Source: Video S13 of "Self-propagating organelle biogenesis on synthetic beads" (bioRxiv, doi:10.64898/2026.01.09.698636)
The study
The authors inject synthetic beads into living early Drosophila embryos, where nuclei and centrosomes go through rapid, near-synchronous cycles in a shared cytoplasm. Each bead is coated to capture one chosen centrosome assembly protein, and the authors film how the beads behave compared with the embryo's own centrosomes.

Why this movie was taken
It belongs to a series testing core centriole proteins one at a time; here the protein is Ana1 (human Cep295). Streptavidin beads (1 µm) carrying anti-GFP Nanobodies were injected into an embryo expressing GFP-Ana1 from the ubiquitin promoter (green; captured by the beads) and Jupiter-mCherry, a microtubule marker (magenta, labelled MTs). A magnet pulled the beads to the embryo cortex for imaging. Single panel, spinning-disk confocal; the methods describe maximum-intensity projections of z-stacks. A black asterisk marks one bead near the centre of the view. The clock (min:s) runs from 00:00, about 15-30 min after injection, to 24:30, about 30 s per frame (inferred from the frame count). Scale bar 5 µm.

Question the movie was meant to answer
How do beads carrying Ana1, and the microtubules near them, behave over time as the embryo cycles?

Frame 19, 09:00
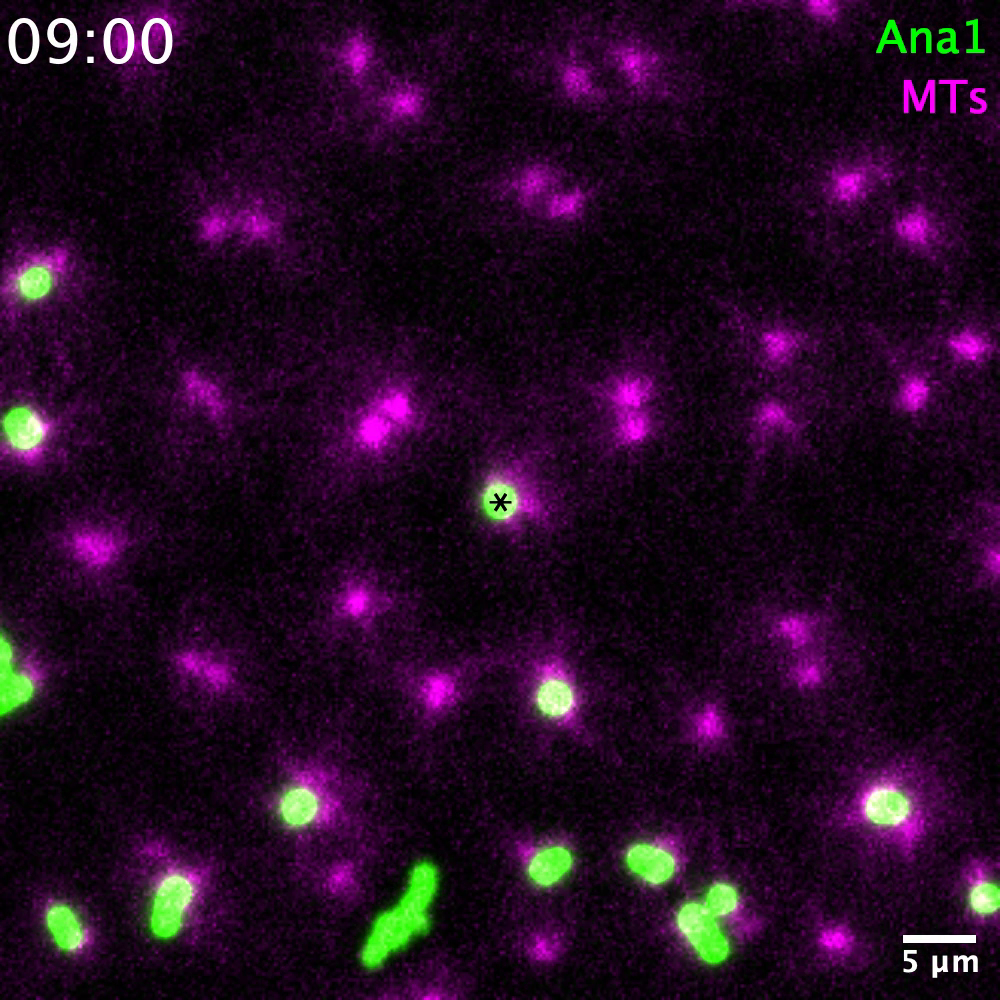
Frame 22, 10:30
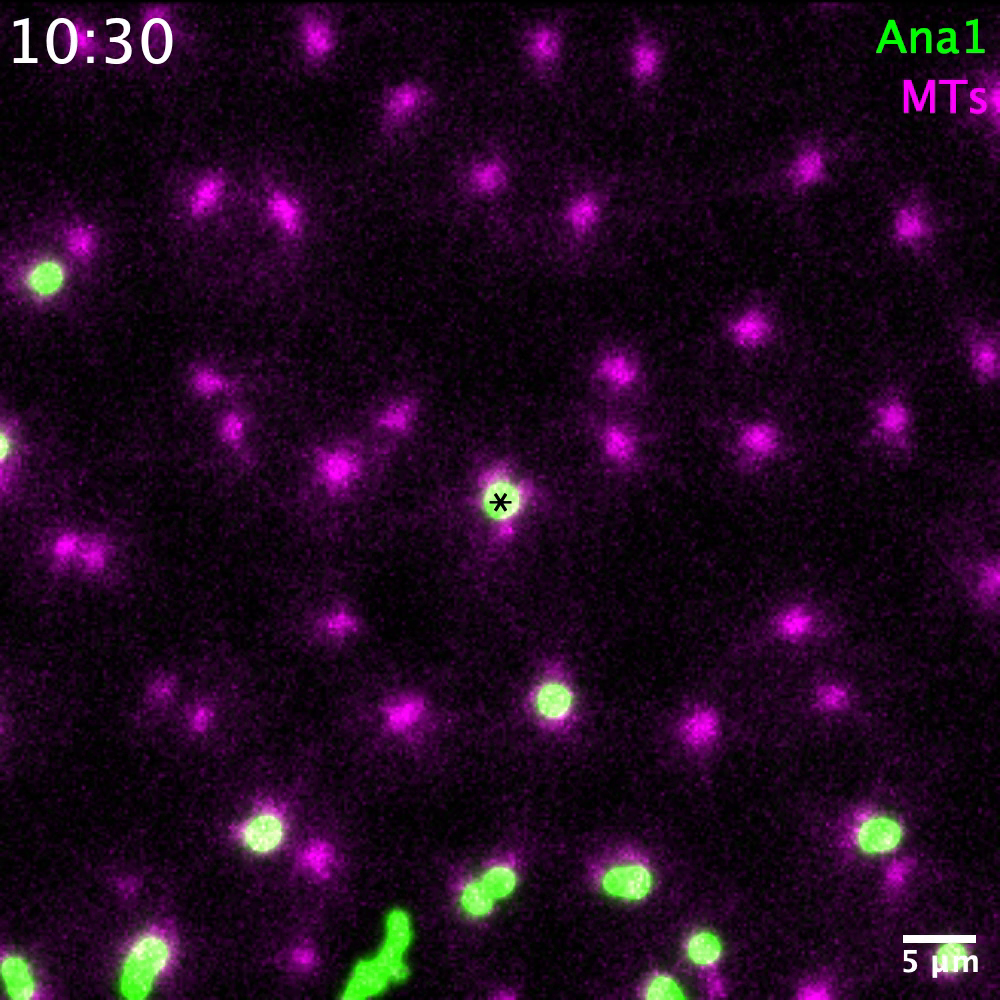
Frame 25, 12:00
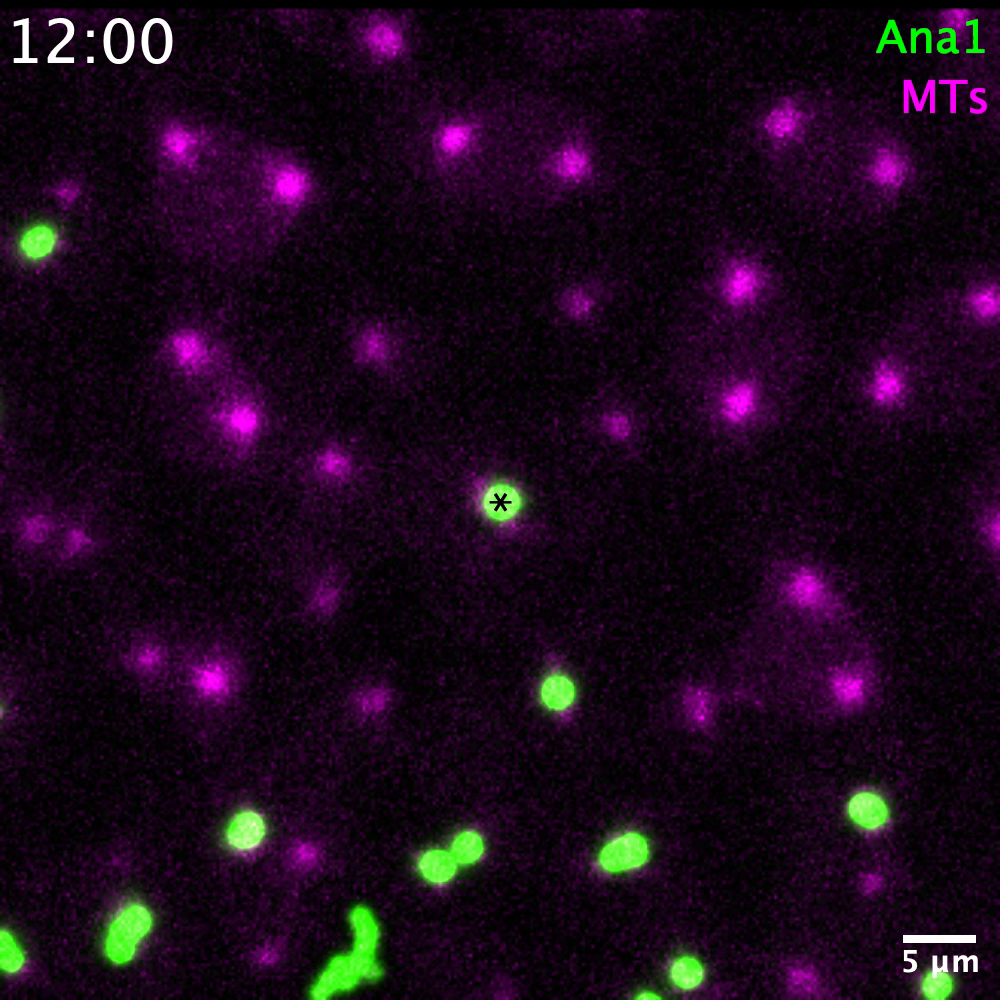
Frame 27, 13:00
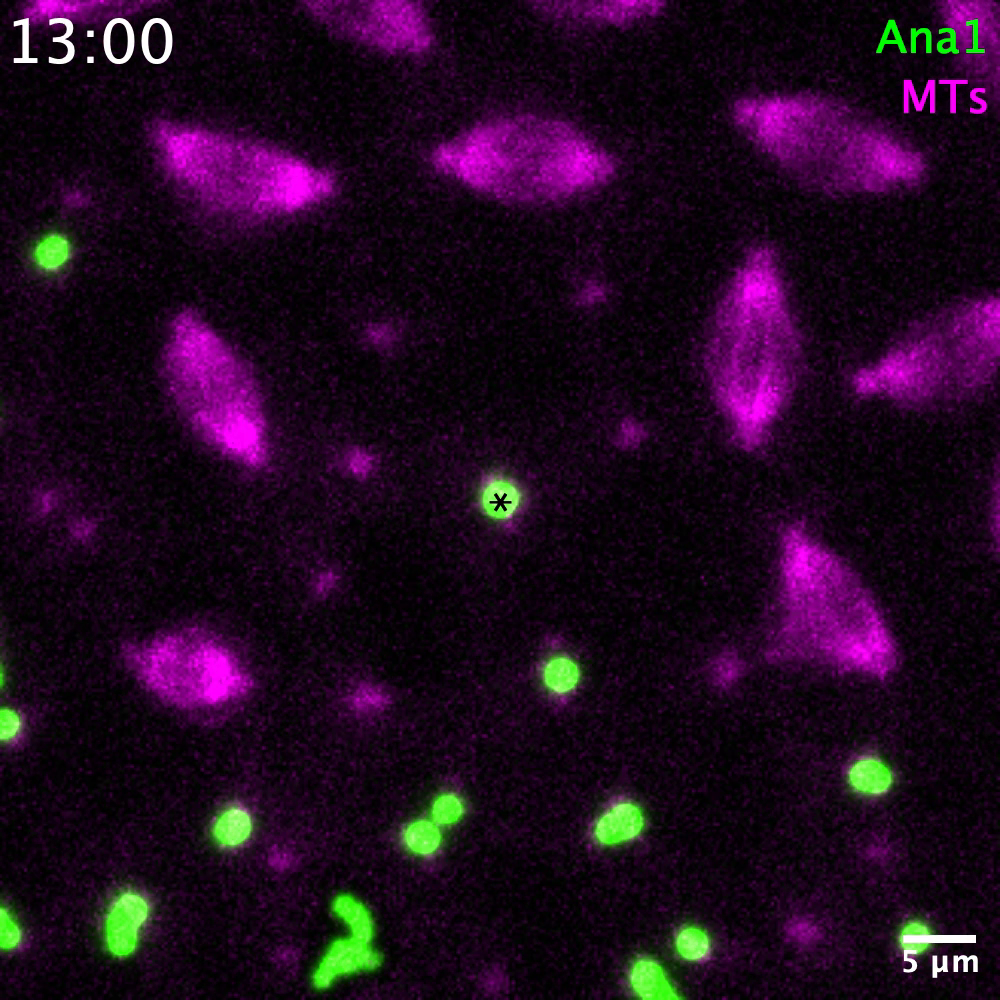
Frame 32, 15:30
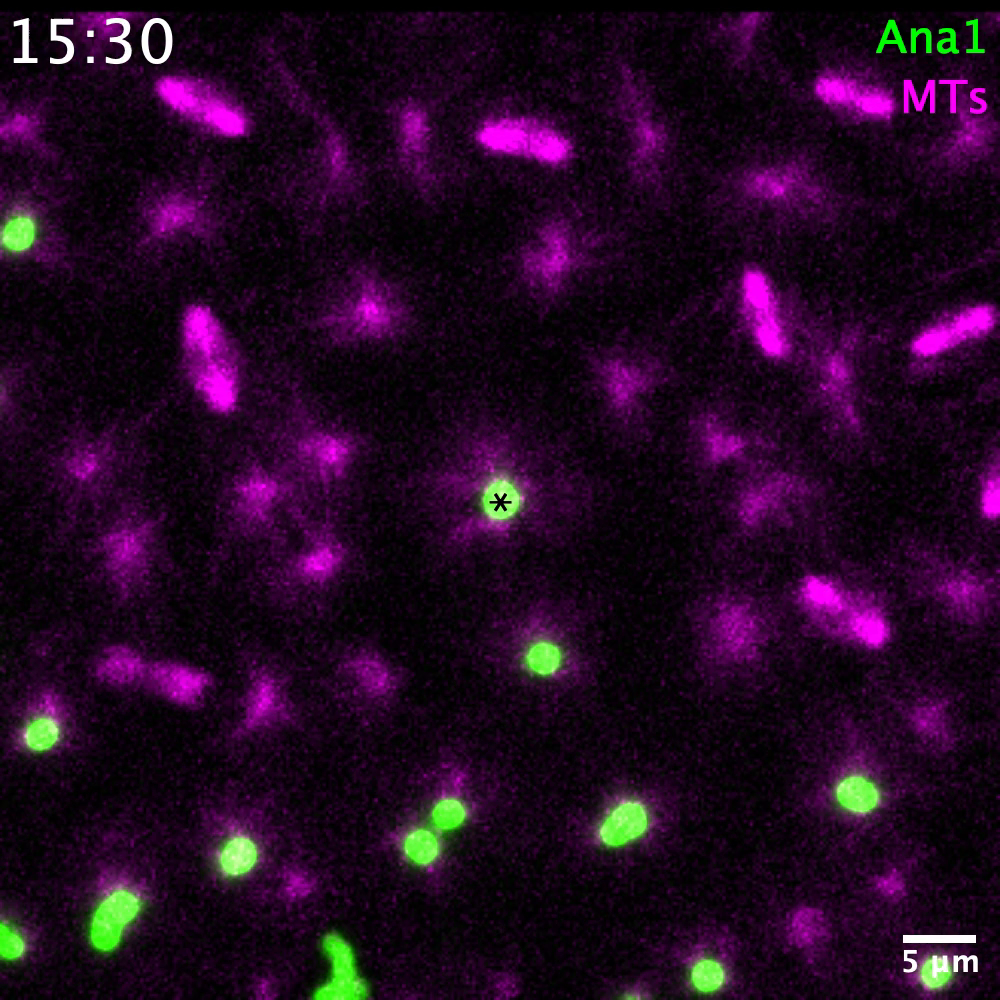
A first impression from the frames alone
Bead-derived foci double with the embryo's cycle, some only after a one-cycle delay. Seen: two first-cycle foci become doublets with the embryo's own centrosomes by frame 19. Three others stay single through that exit and double one cycle later. Established: a new centriole must convert to a centrosome before it can duplicate, and Ana1/Cep295 acts in that conversion. Inference: the delay may separate foci released with a competent centriole from those carrying an immature one that needs another mitosis. Passive scaffold would not be expected to double on schedule.

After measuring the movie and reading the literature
Some bead-born centrosomes wait a cycle before doubling
Of six centrosome-like particles followed from Ana1-coated beads in one embryo, two doubled at the first cell-cycle exit after release and four stayed single until the next (one of those four is ambiguous), a behaviour the authors already describe, and attribute to immature birth, for another bead type.

Beads carrying Ana1 release small microtubule-organising particles. The first reader saw that some double on schedule and others a cycle late. The cause cannot be tested in this movie, because no centriole protein is visible on the particles; the timing can.

I followed six first-wave particles in this one embryo, all seen at beads at frames 3-8. Two of six (A, B) split at the first mitotic exit: a second peak with a clear dip appears at frame 19 in A and frame 20 in B. Four of six (C, D, E and G, the last not listed by the reader) show no such split while A and B part. They divide around the next exit: E by frame 34, D by 35-36, G by 38 and, least clearly, C by 40.

Three of the four are clean. E has a shallow second peak already at metaphase (frame 29) and ends as three foci, so it may have been an unresolved pair. A later particle, H, first seen at frame 20, splits at its first exit; two others stay small and single by eye.

Unequal maturity at birth is the likeliest cause, but what supports it comes mainly from the authors' other beads. The only proxy here is mixed: A was the brightest particle at birth, yet delayed G was brighter than on-time B at frames 8 and 12. Axis ratio, another measure I tried, failed to recognise known pairs. Late release could explain C, but not easily D or E. Pairs closer than about 1 µm would be missed.

The paper already reports the behaviour. Some Sas-6/Ana2 particles fail to duplicate at first and do so 'in later cycles'. Fig S3 follows one that skips a round, Fig 3B and D show dim particles that do not split with their neighbours, and the Video S6 legend says particles duplicate 'either immediately, or in subsequent cycles' and are born 'immature'. For Ana1 beads, Figs 4, 6A, S7 and S10 give recruitment, microtubules and particle counts, not doubling times. Fig S10 links Ana1's Polo binding to Asl recruitment and particle formation. Asl is a known licence for a new centriole's first duplication. Together these make the reader's idea reasonable, but nothing here tests it.

Verdict: the timing difference is real in this embryo. What remains new is that it also occurs on Ana1 beads, in four of six particles, three of them clean. The mechanism, including any special role of Ana1, is untested, and the same delay on Sas-6/Ana2 beads argues against one. Interest is low.

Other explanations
1) Late release missing that S phase's duplication window: C detaches latest (frames 6-7), but D and E are seen beside beads at frames 4-6, about when B is, and still wait; H, seen only from frame 20, splits at its first exit. Release was judged by eye and is unresolved while the aster overlaps the bead. About 15%.
2) Unresolved doublets all along: C, D and G show no usable second peak at frames 16-24 tested, while A and B do at 19-20, but an engaged or held-together pair below about 1 µm would be missed in an MT image. About 10% for C, D, G; about 40% for E, given frame 29 and its three foci.
3) Meeting of separate foci: asters widen and split in place at 30 s sampling. Under 5%; about 15% for E's third focus.
4) MT/PCM fragmentation without centriole duplication: synchrony and the paper's Plk4 requirement for CLiP formation argue against it, but on other beads; not tested for Ana1 particles. About 5%.
5) Endogenous centrosomes mistaken for bead-born: all six start at beads and form no spindle while followed. Under 5%.

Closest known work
Nearest, opened: the source preprint itself (10.64898/2026.01.09.698636, Fig S3/Video S6): same delay and explanation, on Sas-6/Ana2 beads with the reporter visible on particles. Left as new: only that it also occurs on Ana1 beads, 4 of 6 foci (3 clean), one embryo. PMC4046630 (opened at passages): Asl licenses new fly centrioles to duplicate for the first time; natural centrioles, not bead particles. Abstract only: PMC4918730 (Sas-4/Polo conversion), PMC4958303 (Ana1 and Asl maintenance), PMC8325959 (Ana1 recruits Polo); none describes delayed doubling of synthetic particles in its abstract.

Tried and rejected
Automatic tracking (lost four foci). Axis ratio as a doublet test (failed its positive control). dBIC alone (positive for nearly all foci). MT brightness at birth as predictor: suggestive for five foci, mixed once G was measured. Ana1 level from the green channel (not visible). Release time as sole cause. A field-wide count of peaks with a near partner was uninformative because of spindles and crowding. Searches for earlier reports of de novo centrioles skipping a cycle found nothing closer in titles and abstracts.

